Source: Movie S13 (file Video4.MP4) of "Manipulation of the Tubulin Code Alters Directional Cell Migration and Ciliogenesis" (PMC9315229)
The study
The authors remove, overexpress or restore tubulin tyrosine ligase (TTL), the enzyme that adds tyrosine back to detyrosinated alpha-tubulin, in MDCK dog kidney epithelial cells, and test what this does to microtubules, cell migration and epithelial morphogenesis.

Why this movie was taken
To follow growing microtubule ends in polarized cells in 3D; a companion movie shows MDCK cells with TTL. Here, living TTL-knockout cells (label MDCKΔTTL) stably expressing EB1-GFP (grey), which marks growing microtubule plus ends, were cultured in Matrigel for 7 days to form cysts, in which apical surfaces face a central lumen. Single panel, fluorescence microscopy at 37 °C, part of one cyst in view. The printed clock runs from 0 to 69 s (the legend says 63 s), about 3 s per frame. Scale bar 20 µm. According to the legend, an arrow marks an EB1-GFP comet-like structure.

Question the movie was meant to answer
Do EB1-GFP spots move within the cells of a cyst lacking TTL, and if so, in which directions and how fast?

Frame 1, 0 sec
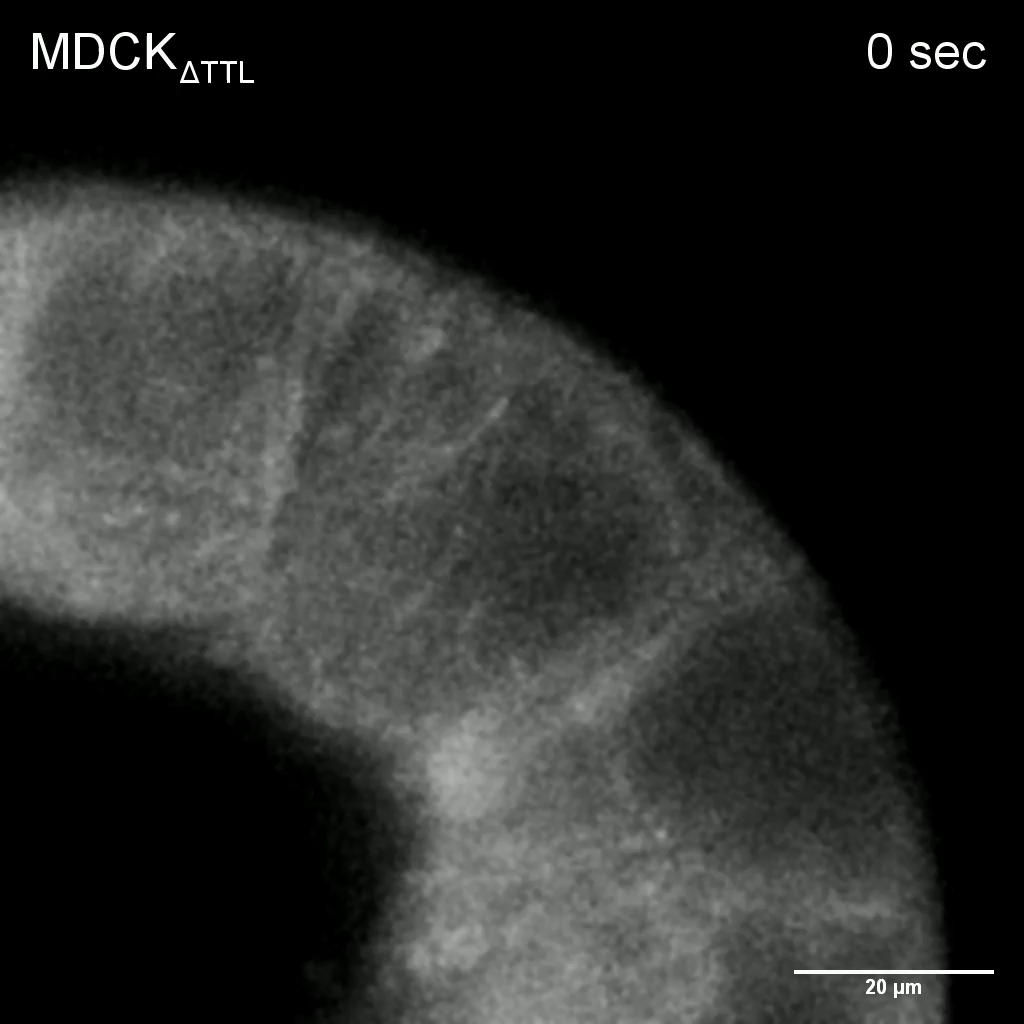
The wall of this cyst is a single layer of tall MDCK cells, with basal surfaces facing the Matrigel, apical surfaces facing the dark, fluid-filled lumen, and neighbours joined along their lateral membranes. In columnar epithelia generally, many microtubules run along the apicobasal axis with minus ends anchored near the apex and plus ends growing toward the base, alongside a meshwork under the apical surface. EB1 recognizes the nucleotide state of freshly added tubulin, so it gathers at growing ends as a short comet and leaves as the lattice matures. Without TTL, detyrosinated tubulin cannot be turned back, and CAP-Gly proteins such as CLIP-170 bind such microtubules poorly. EB1 itself does not need the tyrosine, so the test is whether growth persists, and with what direction and speed.

At time zero the epithelium is polarized and has an open lumen despite lacking TTL. Much EB1-GFP is a diffuse cytoplasmic pool, which leaves the large dim areas, probably nuclei, standing out. Signal is higher along several lateral borders and in parts of the apical cytoplasm, and thin streaks, one beside a probable nucleus, run roughly apicobasally. These may be comets or EB1 along microtubules or bundles; a single frame cannot show whether they grow, or which way.

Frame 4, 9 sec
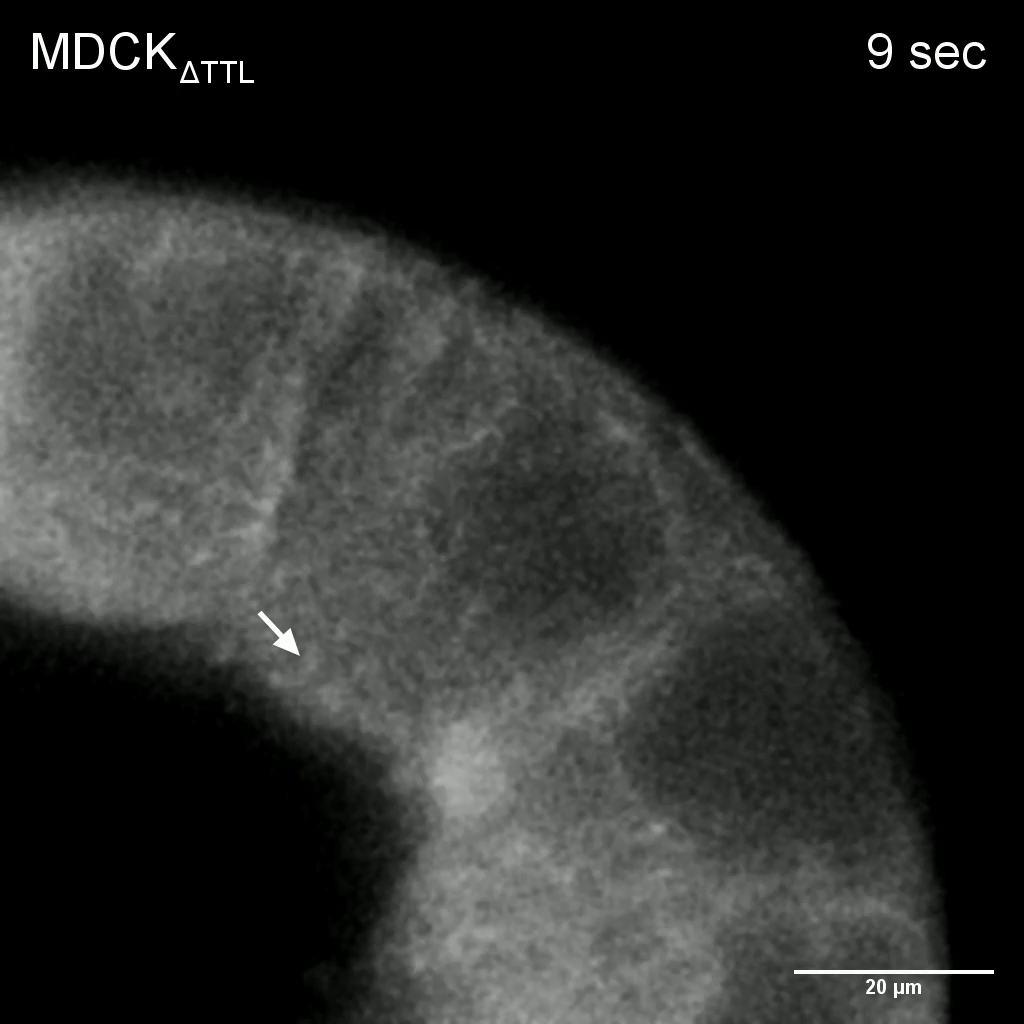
An EB1-GFP patch marked by the authors' arrow from 6 s sits in the apical cytoplasm of the middle cell, about 5-6 µm from the lumen, and may be a growing microtubule end. It is only slightly brighter than the cytoplasm. Between 6 and 9 s its centre shifts about 0.6 µm toward the lumen, half as far as the arrow does, so any growth is at most about 0.2 µm/s, and one step of so faint a spot is weak evidence. If the shift is real, this plus end is growing apically, against the main basal-directed array expected in columnar cells, perhaps as part of the subapical meshwork.

The streak beside the probable nucleus fades within about 6 s, and a shorter, curved one is visible nearby at 9 s. It was therefore not simply a stable bundle: EB1 may have left a maturing lattice, or the microtubule left the focal plane. In the cell beyond the brighter of the two lateral borders, an EB1 focus at the edge of the nucleus stays within about 1 µm from 0 to 9 s, more like a paused end or anchored site than a travelling comet. The lateral-border signal persists and the cells keep their shape, so the visible change is confined to the cytoplasmic EB1 pattern.

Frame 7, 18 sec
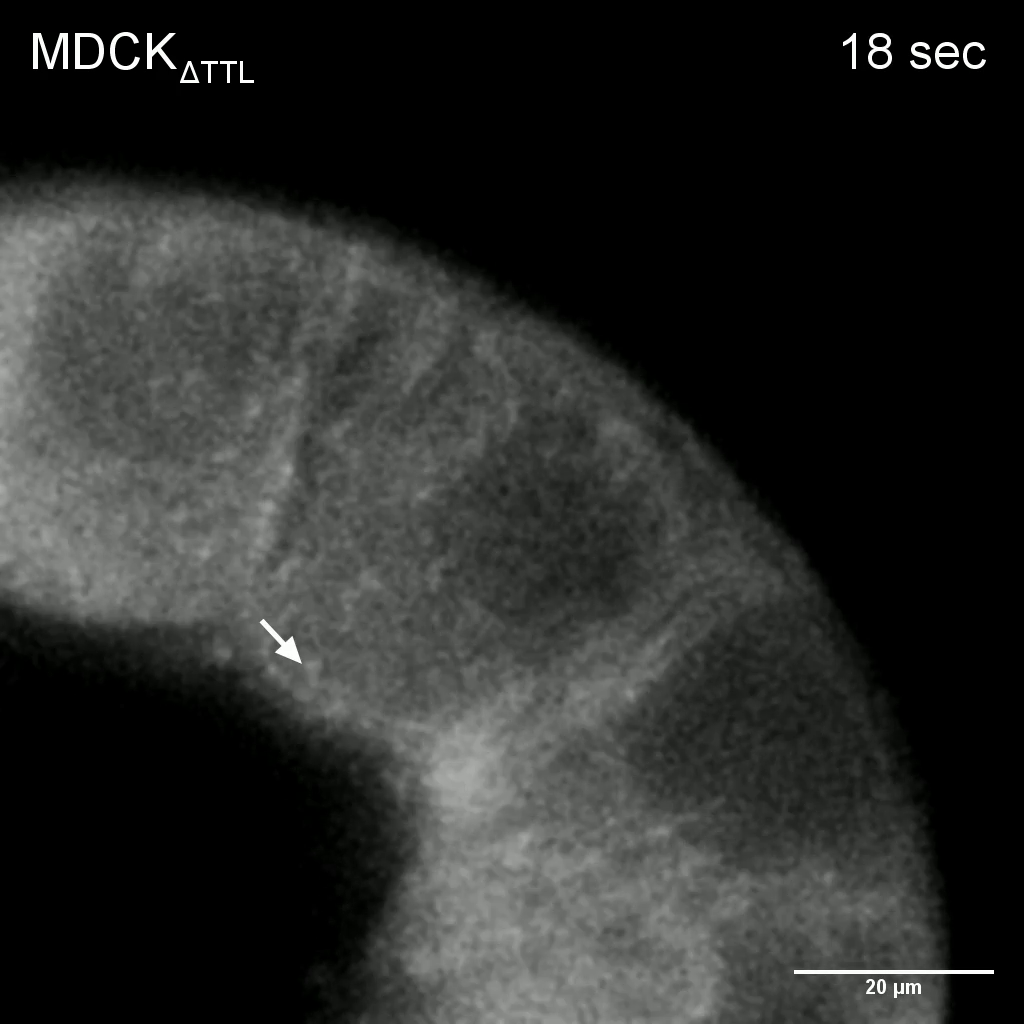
The arrowed EB1-GFP patch is not advancing: it now stands out better, about 2 µm long and elongated like a comet, yet its centre stays within about 0.3 µm from 9 to 18 s. Growth at 0.2 µm/s would have carried it nearly 2 µm. It is still some 5-6 µm from the lumen, so a collision with the apical surface is an unlikely reason. A paused end, an end growing through the focal plane, or EB1 held at a fixed site would each fit.

In the neighbouring cell, a thin oblique EB1-GFP streak, roughly 7 µm long, links the apical part of the lateral border to a bright focus in the apical cytoplasm. The streak is clearest at 12 s and lost by 15 s, but the focus remains within about 1 µm to 18 s, as a centrosome or another organizing site would. Higher in this cell, a second focus creeps toward the lateral border and base at roughly 0.1 µm/s, a possible slow-growing end. Along the opposite border of the arrowed cell, two parallel apicobasal streaks are sharper at 18 s, probably microtubules or bundles along the lateral membranes. The EB1 pattern thus keeps remodelling without TTL, while the epithelium holds its shape.

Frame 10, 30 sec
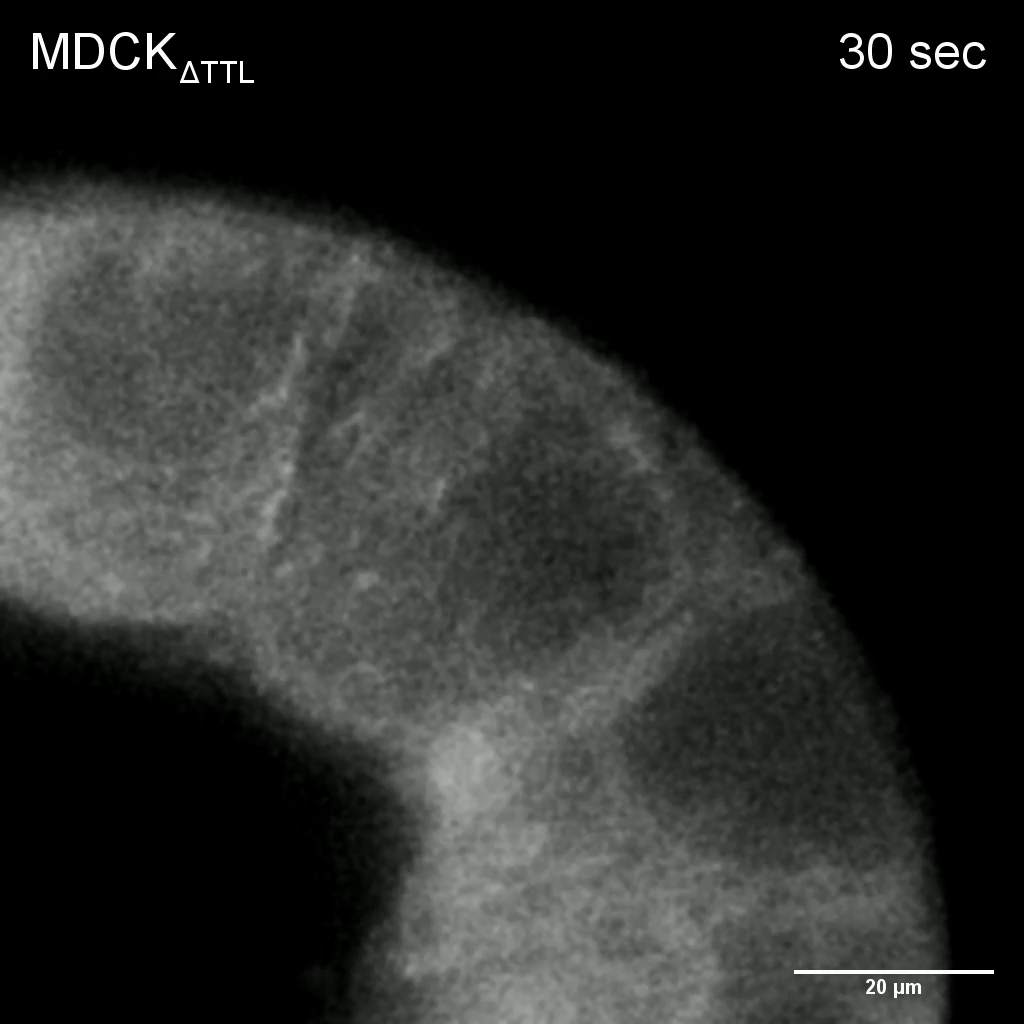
Microtubule ends probably are growing toward the base without TTL, though not at the authors' arrow. In the cell beyond the bright border, a faint EB1-GFP streak along the flank of the nucleus advances about 2 µm basally from 18 to 30 s, near 0.16 µm/s. In the cell on the other side of the arrowed one, the focus that was creeping toward the lateral border gains a further 1.5 µm or so, about 0.1 µm/s. At 24 s it extends into an oblique streak reaching the border, steeper and about 8 µm long by 30 s. Both directions fit plus ends growing away from the apex, but the signals are weak and movement within the focal plane is all that can be seen.

The arrowed patch stays within about 0.3 µm from 18 to 24 s and is gone by 30 s, having lost its cap or left the focal plane without ever travelling.

Other EB1 is not riding on advancing tips. In the arrowed cell's apical cytoplasm, a patch stays put from 21 to 30 s, when growth at 0.2 µm/s would have carried it nearly 2 µm. Foci along the lateral border also hold their positions, as expected of EB1 on bundled lattices or paused ends near the cortex.

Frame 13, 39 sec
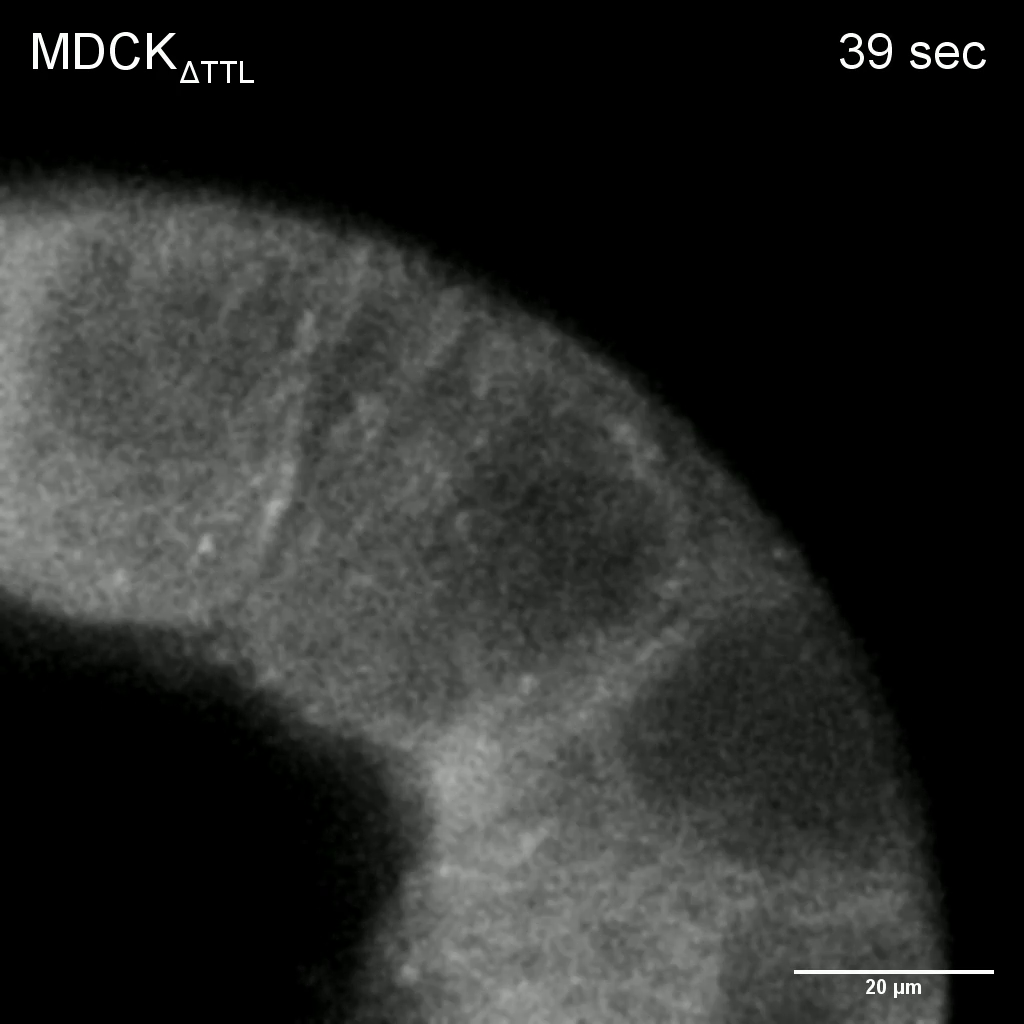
EB1 is both held at fixed sites and, probably, carried basally on a growing end in this cyst without TTL. In the cell beyond the bright border, the faint EB1-GFP signal on the nuclear flank nearly vanishes at 33 s and reappears about 1 µm nearer the base by 36 s. At 39 s a streak stands roughly 3 µm farther on along the same path. That last step is too long for one end growing at the earlier 0.16 µm/s, so a second end on the same track, or one re-entering focus, is likely.

In the cell on the other side of the middle one, the apical EB1 focus first seen with the streak at 12 s is still there and brightens from 36 to 39 s while shifting less than about 0.5 µm. Its persistence makes a single end growing through the plane unlikely and favours an apical centrosome, another nucleation or anchoring site, or paused ends.

The stationary patch in the formerly arrowed cell persists to 36 s, then weakens by 39 s, so it was not permanent. The oblique streak at the border weakens, probably because its cap matured or it left focus. Along the border, EB1 merges into a steadier apicobasal line, consistent with bundled microtubules.

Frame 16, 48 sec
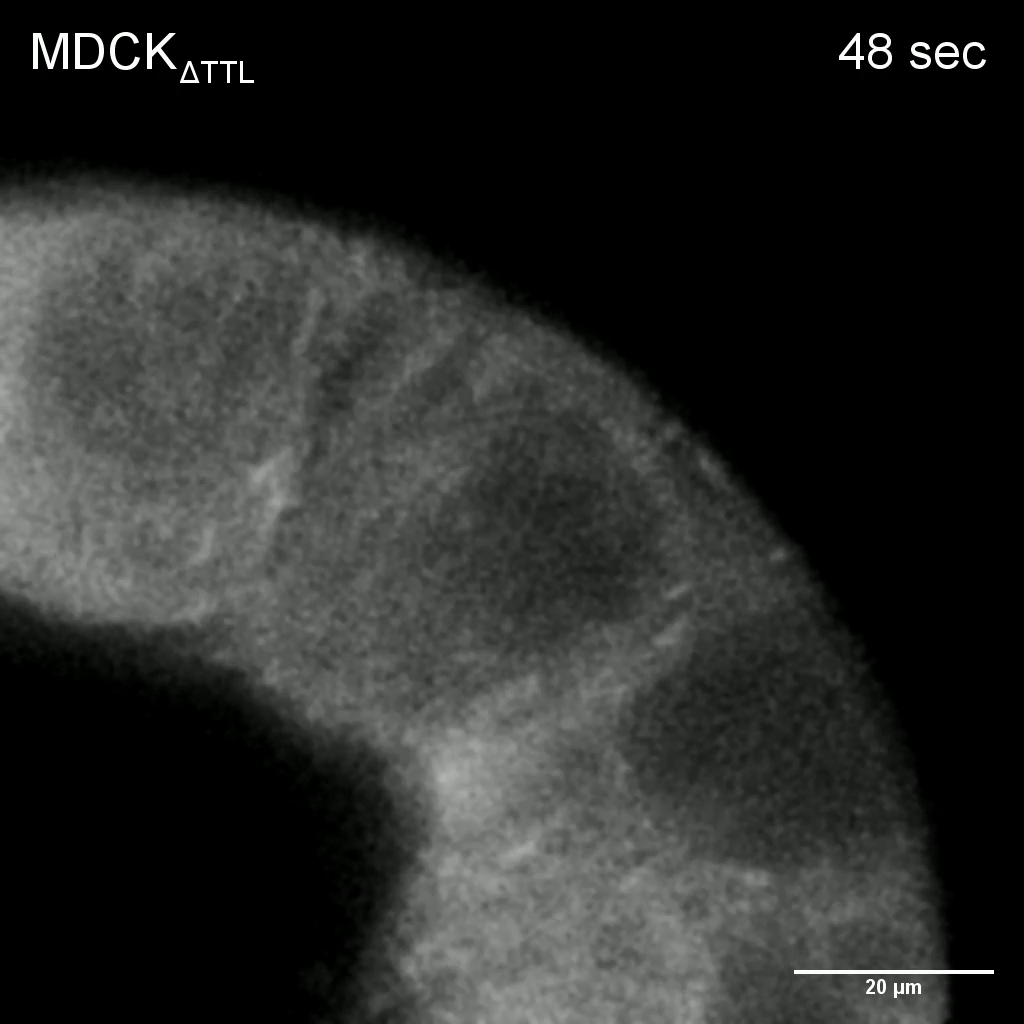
A microtubule end is probably growing toward the base in the cell beyond the bright border, in what looks like a true EB1 comet without TTL. From 42 s its EB1-GFP streak, 3-4 µm long and tapering toward the apex, is the clearest in that cell; it runs along the flank of the nucleus, on the path taken by the fainter signal before. Its leading edge advances about 1 µm basally by 48 s, near 0.2 µm/s, a plausible growth speed, although its brightest point moves less.

In the cell with the persistent apical focus, EB1-bound microtubules converge on a lateral border. A second focus, faintly present beside this border at 39 s, becomes by 48 s a bright oblique streak meeting the border line, so the signal forks. Its centre shifts less than 1 µm from 42 to 48 s, and the border's brightest patch stays within about 0.5 µm. A microtubule swinging into the border bundle, or an end captured at the lateral cortex, would both fit better than growth along the border.

The apical focus lengthens to a 3-4 µm streak at 48 s; a new end leaving a nucleation site is one possibility, a filament tilting into focus another. Nearer the base, a thin streak about 6 µm long holds position from 42 to 48 s, suggesting EB1 along a lattice or bundle.

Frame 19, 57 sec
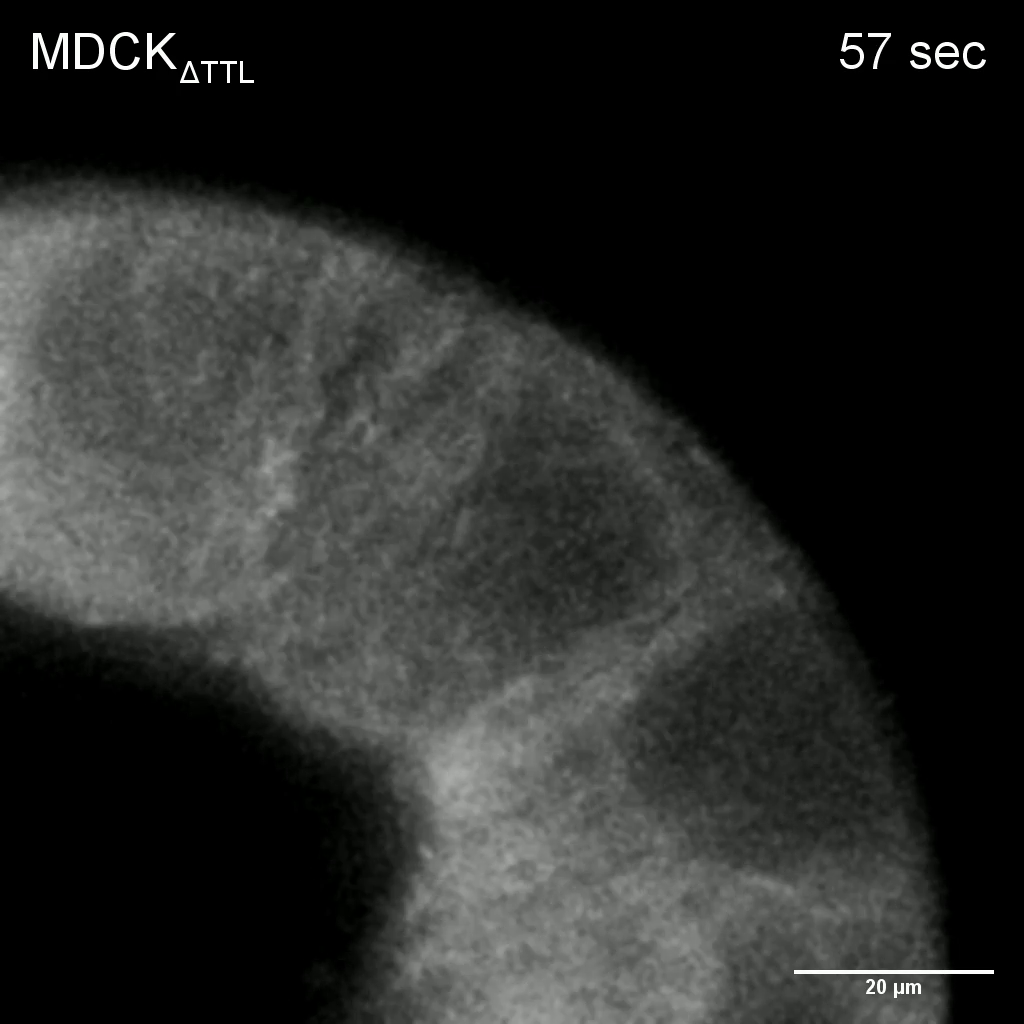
The comet-like EB1 streak in the cell beyond the bright border keeps travelling toward the base, so plus-end growth continues without TTL. Between 48 and 54 s its leading edge gains about 2 µm, and its brightest point moves about 2 µm by 57 s, giving roughly 0.2-0.3 µm/s at the tip. The streak draws out to about 5 µm and dims at 57 s as it passes the flank of the nucleus, perhaps because its older lattice keeps some EB1 or because several ends share the path.

On the other side of the middle cell, the microtubules that met at the lateral border have probably settled into its apicobasal bundle. The forked signal contracts into a compact patch at 51 s, then forms a nearly straight, uneven line by 57 s, with its position changing by no more than about 1 µm. This fits a microtubule swinging alongside its neighbours, or ends paused at the lateral cortex.

The streak at the apical focus stays in place at 51 s and is barely visible by 54 s, which gives no support to a new end growing away from a nucleation site. In the middle cell, a small curved EB1-GFP structure appears near this border at 57 s, perhaps a new end entering focus, but one frame gives no direction.

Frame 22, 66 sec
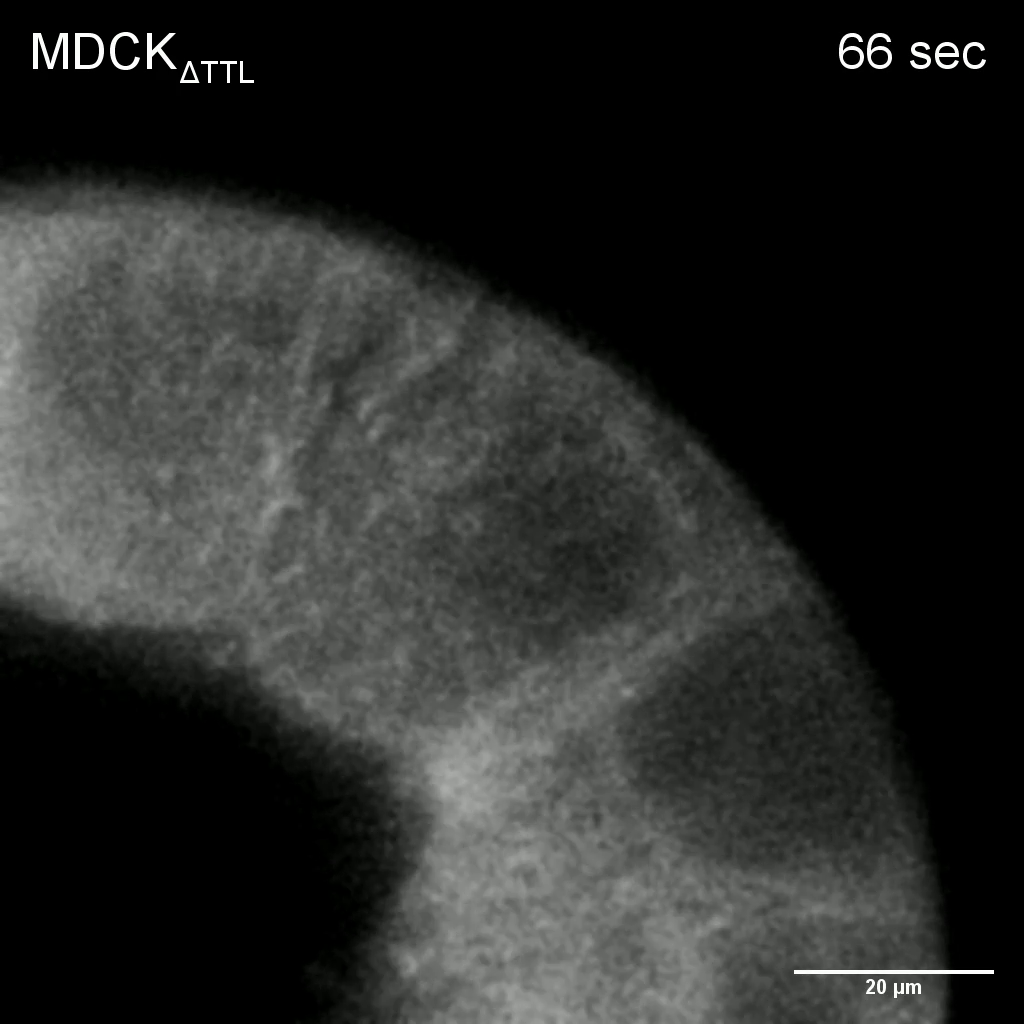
EB1 binding strengthens along a long microtubule or bundle in the basal half of the middle cell, without TTL. Its oblique path was already faintly marked; between 57 and 60 s the signal along it rises by about half, and it reads as a streak of roughly 13-15 µm that remains on the same path at 63 and 66 s. A growing cap normally spans only a micrometre or two, so this is better read as EB1 along lattice, or several ends on a bundle, than as one comet. More of the filament coming into focus could also brighten it. Two short streaks at 66 s lie where the curved structure was at 57 s, so a new end travelling apically is not supported.

In the cell beyond the bright border, the basal-directed comet fades from 60 s and its remnant no longer advances, so that end probably paused, lost its cap or left the focal plane.

At the other border, the EB1 line resolves into two foci, the lower hooked. Both stay within about 0.5 µm from 63 to 66 s, consistent with paused or bundled ends. A short oblique streak stands out nearer the lumen at 66 s, its direction unknown.

